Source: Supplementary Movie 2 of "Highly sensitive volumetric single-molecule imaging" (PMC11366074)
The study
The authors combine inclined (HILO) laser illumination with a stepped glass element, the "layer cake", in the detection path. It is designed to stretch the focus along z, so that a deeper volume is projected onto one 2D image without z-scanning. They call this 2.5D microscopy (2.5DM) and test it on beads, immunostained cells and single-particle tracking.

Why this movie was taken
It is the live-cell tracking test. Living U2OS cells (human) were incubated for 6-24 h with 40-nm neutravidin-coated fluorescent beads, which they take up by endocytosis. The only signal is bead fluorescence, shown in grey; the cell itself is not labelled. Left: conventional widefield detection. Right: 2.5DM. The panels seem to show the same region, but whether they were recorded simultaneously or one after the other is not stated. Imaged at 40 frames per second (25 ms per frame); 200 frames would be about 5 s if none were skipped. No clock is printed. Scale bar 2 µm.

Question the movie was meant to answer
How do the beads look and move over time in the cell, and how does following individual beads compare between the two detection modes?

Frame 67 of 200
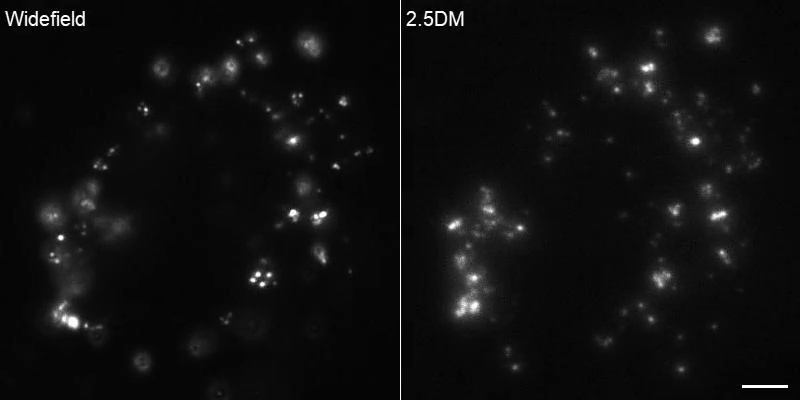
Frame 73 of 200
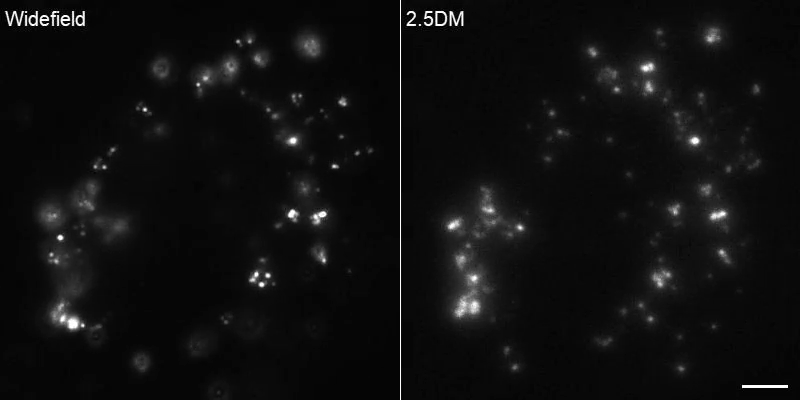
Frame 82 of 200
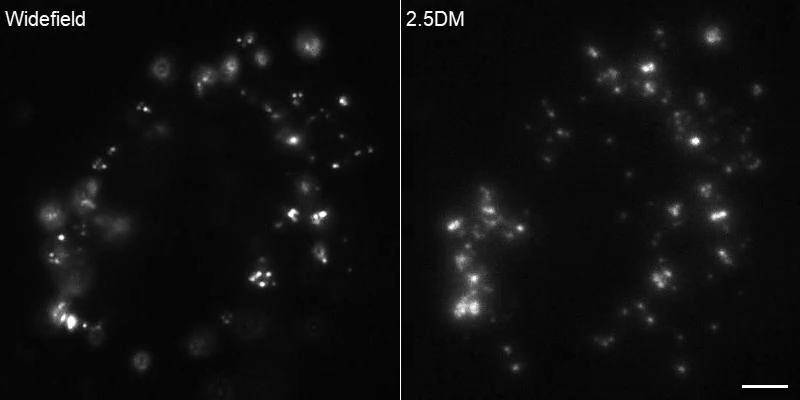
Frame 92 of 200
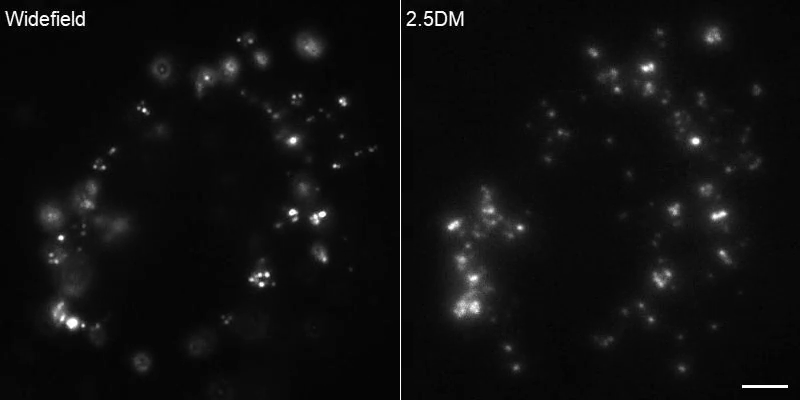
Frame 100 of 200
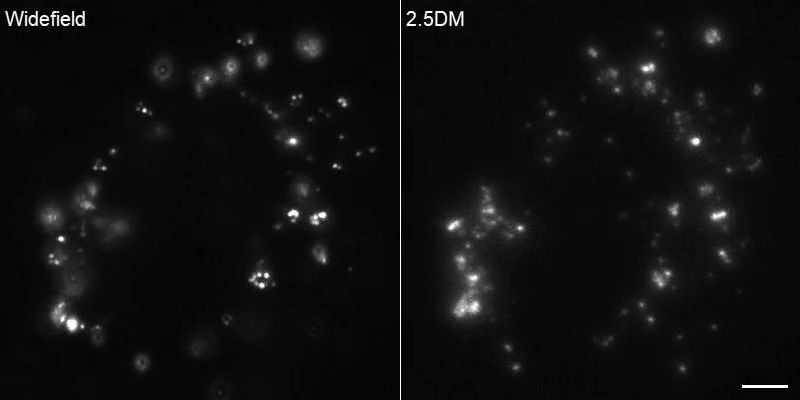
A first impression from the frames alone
Two neighbouring carriers lose focus in the same one-second window and neither returns. Frames: the isolated ring widens, dims and gains a central dot between about frames 57 and 101. Its right-hand neighbour loses its sharp edge spot by about frame 92 and its sharp core by about frame 111, then stays a blurred patch to the end. The next carrier along, a compact ring, keeps its form, so focus drift does not explain this. The notes treated the ring's depth change as its own and the neighbour's losses as wandering, but the neighbour's sharp spots do not clearly come back. Inference: a local patch of cytoplasm or overlying membrane may have moved in depth with both carriers. Two independent axial excursions remain possible.

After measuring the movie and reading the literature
Neighbouring bead carriers probably blur separately, not together
Two neighbouring clusters of swallowed fluorescent beads in one living cell both went out of focus in just over a second, but one cluster's bright spots faded at different moments and shifted against each other, so the two probably did not move in depth as one piece.

What could not be tested comes first: the movie has no depth calibration, no membrane label and no second live-cell movie. The cause of the blurring is therefore inferred, from one pair of carriers in one cell.

Swallowed beads sit in small carriers around a dark, presumably nuclear, area. In widefield, a carrier that leaves the thin focal plane becomes a ring or haze. The first reader saw two neighbours do this within about a second and suggested that a local patch carried both.

The appearances are real. The ring is stable until about frame 51, then widens from 0.15 to 0.35 µm by frame 111, midpoint frame 76, and does not return. In the neighbour, the edge spot goes at frame 81-82 and the core at 106-110. Neither is regained properly; the edge spot rebounds partly at 107-117. Lateral drift is below 0.1 pixel.

The shared-movement reading is not supported. The neighbour's core was absent at first, appeared at frame 13, vanished at 23 and returned at 28 while the ring was unchanged. It then sharpened while the ring blurred, and went 24-28 frames after the edge spot. Over 63 frames with both spots sharp, the core moved against a nearly fixed edge spot: angle 22° to 42°, separation 5.9 to 9.0 pixels. Rearrangement within the cluster is thus seen; whether it is a tumbling vesicle, beads sliding in one, or several close vesicles is not. Cluster light is kept.

Across the movie, focus changes of spots 1-2.5 µm apart are uncorrelated, while an injected shared loss gives 0.49. Of 83 neighbouring carrier pairs, only this one had same-sign steps within 40 frames, against 2.3 expected by shuffling.

Several measurements point the other way. Ring and edge midpoints are 5 frames apart, and their traces track each other at r=-0.93 over frames 55-104. The three strongest losses lie on these two carriers; random carriers are this close in 8.5% of cases. Spots 0.5-1 µm apart correlate weakly (0.14), and core and carrier C reach 0.45 with one measure. A shared shift with the core crossing focus from the other side remains possible; simulated depth was ambiguous.

The paper already shows the ingredients: a bead turning into a ring and back (Fig. 4e) and tumbling multi-bead carriers. PMC9035719 measured axial carrier motion in calibrated 3D. I conclude: real focus losses, probably independent, of a kind the paper reports.

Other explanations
1. Shared local depth movement of cytoplasm or membrane (first reader): ~8%. For: ring and edge spot go together (5 frames; r=-0.93). Against: core timing, core-edge relative motion, carrier C, movie-wide null. A shared shift with the core crossing focus from the other side, plus separate internal motion, is not excluded because depth is uncalibrated.
2. Local tilt or pull acting on ring and edge spot only: ~5%. For: the same close timing. Against: edge spot stays laterally fixed (within ~1.5 px); not separable without 3D data.
3. Bleaching or bead loss: ~3%. For: ring flux falls 21%. Against: cluster flux is kept, and ring light spreads past the aperture (spread inferred).
4. Focus or stage drift: <1%. Lateral drift <=0.06 px; other carriers do not change together.
5. Compression or splice artefact: <1%. Changes span many frames.

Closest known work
PMC11366074 (source, opened): nearest. Same cells, beads and widefield defocus rings, and it reports tumbling of multi-bead carriers. Differs: no timing of neighbouring carriers.
PMC9035719 (opened): calibrated 3D tracking of endocytosed 100-nm particles in A549 cells; axial motion constrained and homogeneous across the cell; particles diffuse on the inner membrane of ~0.49 µm vesicles, mainly after microtubule removal. Same: axial carrier motion and in-vesicle bead motion. Differs: single particles; in-vesicle motion was rare in untreated cells, so it does not directly support that mechanism here.
PMC8774281 (opened): lysosome and nanoparticle tracks; a close pair (0.8 µm) moving independently. Differs: lateral motion only.
PMC11304332 (abstract only): endosome rotation in 3D with anisotropic particles.
What is left as new: only the negative timing result for this one pair, which is not a finding in itself.

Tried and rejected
Depth from a simulated scalar PSF: fitted z jumped in sign and size (about -0.55 to +1.15 µm within one setting) and with assumed depth, so no depth is claimed. Lateral co-motion: ring patch ends 1.2 px lower, cluster patch 1.2 px higher (20-frame averages, biased by shape change); weak evidence against co-motion. The 2.5DM panel as second view: rejected. Movie 1: no cell, tracks drawn on top. Spot traces sit on haze, so background is ~20-30; loss frames checked at 3 filter scales. The step test finds only strong one-way changes (12 of 40 carriers), so its pair counts are small.

